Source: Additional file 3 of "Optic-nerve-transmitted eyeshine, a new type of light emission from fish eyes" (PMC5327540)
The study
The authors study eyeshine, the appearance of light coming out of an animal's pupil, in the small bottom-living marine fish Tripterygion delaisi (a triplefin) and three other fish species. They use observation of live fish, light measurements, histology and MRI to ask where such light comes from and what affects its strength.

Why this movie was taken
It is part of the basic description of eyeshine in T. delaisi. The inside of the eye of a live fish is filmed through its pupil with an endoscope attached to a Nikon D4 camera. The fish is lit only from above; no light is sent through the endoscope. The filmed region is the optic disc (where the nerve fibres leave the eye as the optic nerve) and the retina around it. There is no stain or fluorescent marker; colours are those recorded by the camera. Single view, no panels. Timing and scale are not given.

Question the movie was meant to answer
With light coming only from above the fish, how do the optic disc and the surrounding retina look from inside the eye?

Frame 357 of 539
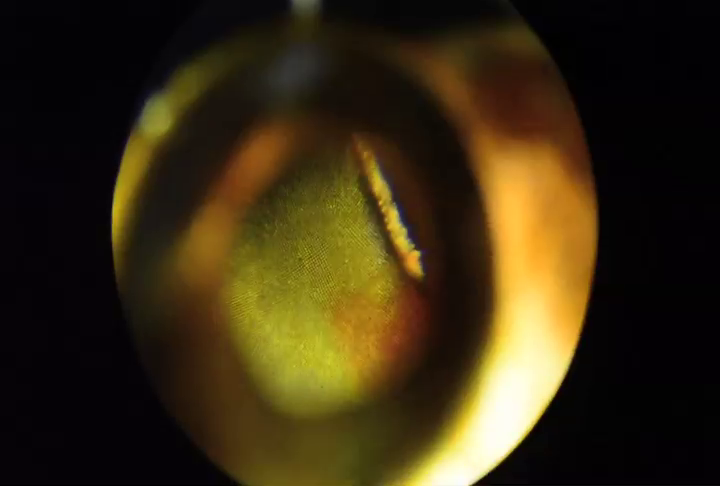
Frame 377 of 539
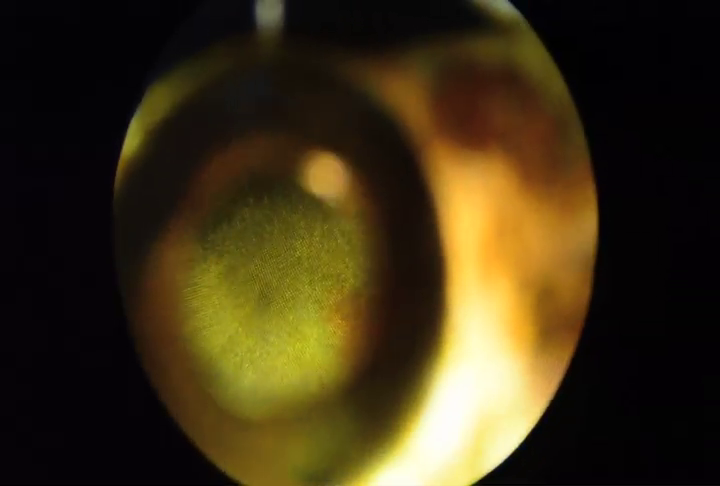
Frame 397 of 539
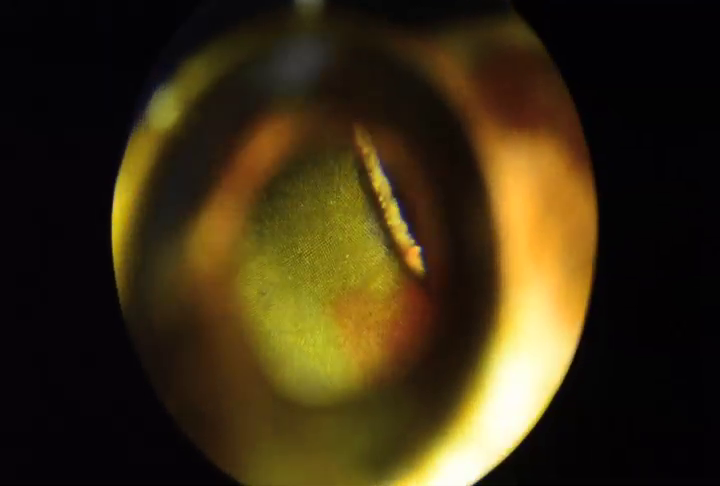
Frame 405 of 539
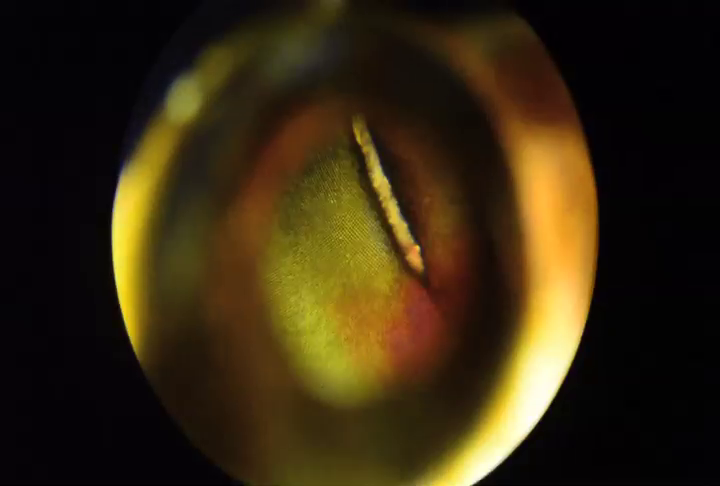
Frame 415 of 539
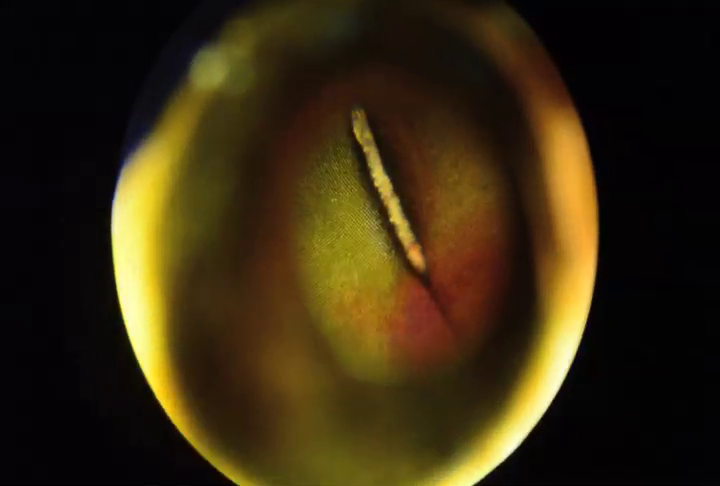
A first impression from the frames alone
The orange strip may be a mirrored secondary image of the optic disc. Seen: at 354-357, 397 and 539 the strip is elongated, roughly as long as the disc at 539, and tilted the opposite way, like a mirror image. It dims and merges into an arc when the disc disappears (369-385) and is distinct again when the disc is back (397). At 508-523 it brightens and bends. Inference: light from the disc or nearby reddish tissue could leave through the lens edge, or through a gap beside the lens, and form a second distorted image. If so, disc light leaves the pupil in more than one direction, which matters for who can see the eyeshine. Its more orange hue weakens a pure disc origin, and front-of-eye tissue remains possible.

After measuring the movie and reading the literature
Orange strip moves with eye front, not disc
A blurred orange strip seen beside the glowing optic disc in one filmed fish eye is real, but it shifts with the front of the eye while the disc stays still and its brightness does not follow the disc, so it is more likely a glare or lens-edge feature than a second image of the disc; its actual source was not tested.

When the inside of this triplefin's eye is filmed under light from above, the optic disc glows as a narrow sharp bar. Later in the movie a blurred orange strip appears on the other side of the sharp retinal window. The first reader asked whether it is a mirrored second image of the disc, sending disc light out in more than one direction. The deciding tests, shading the disc or lighting it with a known colour, cannot be run here, and no other movie shows this view.

The strip is real. It is about as long as the disc (178-187 against 154-176 px), leans the other way, fades when the disc slips out of the window and returns with it.

The link with the disc is weak. In 86 frames with the disc in view, the strip ranges from 144 to 462 in summed brightness while the disc stays at 354-454; the two are uncorrelated (r=-0.01).

Motion is the strongest evidence. The disc hardly moves in the frame when the camera shifts (slopes 0.02-0.13 relative to an iris-side bead). The strip moves with the bead or slightly more (1.06-1.26, in 28 of 30 and 33 of 33 frames). An equal-size inverted image should move about twice as far, by inference. The lens itself was not tracked.

Geometry is mixed. A round lens can place images of the disc only at the disc's azimuth or directly opposite. In two of four frames none of the strip is there at the estimated centre; in the other two about 40% is, and a 40 px centre error would raise this to 85-88%. A ray trace of four assumed lens profiles gave no opposite-side image.

The best reading is a glare or lens-edge feature at the front of the eye, about 70% likely. It is one stretch of an orange ring around the window that persists with the disc gone. Its source is untested. Brightness follows the amount of lit pupil rim (rho 0.93), but so does a plain patch of retina (0.78), the link falls to 0.32 in one block once camera position is removed, and five sampled frames without a strip had more lit rim than frames with one. So the lit rim is not shown to be the cause.

The protruding lens and the gap beside it are known in this species. The source paper does not discuss the strip in the passages read; Fig. 2c shows a similar unexplained orange patch. One open point: as the disc leaves, its upper tip curls into a round pink blob on its own side, perhaps edge distortion of disc light.

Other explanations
RIVAL 1, mirrored lens image of the disc (first reader): about 10%. Tests needed: shading the disc or a coloured light at the disc (cannot be run), motion, azimuth, ray trace (run). FOR: similar length, opposite tilt, fading at 371-389; azimuth overlap 39-41% at 500 and 539, and up to 85-88% if the estimated lens centre is 40 px off. AGAINST: at 357 and 397 overlap is 0% at the estimated centre and at most 5% and 22% for 20 px error, though up to 27% and 44% for 40 px. So 2 of 4 frames go against it and 2 of 4 do not decide. An equal-size inverted image should move about twice as far as the lens (inference); measured 1.06-1.26. A ray trace of four assumed graded-sphere profiles gave no opposite-side image (same side 0.7-16.2°; past the lens at least 40°), but the profiles were not measured and surface reflections were left out. Net colour is redder than the disc.
RIVAL 2, direct view past the lens onto deep eye wall: about 10%. FOR: known aphakic gap. AGAINST: deep tissue seen directly should shift less than the iris; measured shift is as much or more.
RIVAL 3, reddish tissue near the disc imaged by the lens rim: about 10%. FOR: hue, fading near the disc's exit. AGAINST: motion, though it shares the azimuth uncertainty.
RADIANCE TEST: raw strip R exceeds disc R in 16 of 86 frames, but not after background subtraction (172 against a raw disc 179 at 510); not decisive.

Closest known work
Nearest: PMC5327540 (opened): same eye and movie; one projected disc beam, no second image; Fig. 2c shows a similar patch without comment. PMC5830713 (opened): same species; the protruding lens focuses downwelling light on the lower iris; no strip inside the pupil. PMC5732991 (opened): same species; antero-ventral aphakic gap; nothing on light leaving through it. PMC6097150 (opened): zebrafish iris as a barrier to sideways light; no secondary image. PMC2974646 (opened): zebrafish funduscopy; passages read do not describe such a strip. Six searches found no report of a secondary disc image in fish. What is left as new is only the description of an unexplained, probably optical, strip in one movie.

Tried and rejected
The claim that the strip simply follows the lit rim was withdrawn after a check (retina control also follows it; strip-free frames with more lit pixels). In the same check the contrast measure at 277-321 and 425-469 was contaminated by the left rim inside the search box and is not used. Automatic window segmentation leaked. Automatic disc ends failed at 357 and 397 and the first azimuth code mishandled angles crossing zero; redone with hand-marked ends. Orange-iris pixel count was inconsistent (rho 0.08 overall; 0.91, 0.95, 0.49 in blocks). Radiance comparison dropped after background subtraction.

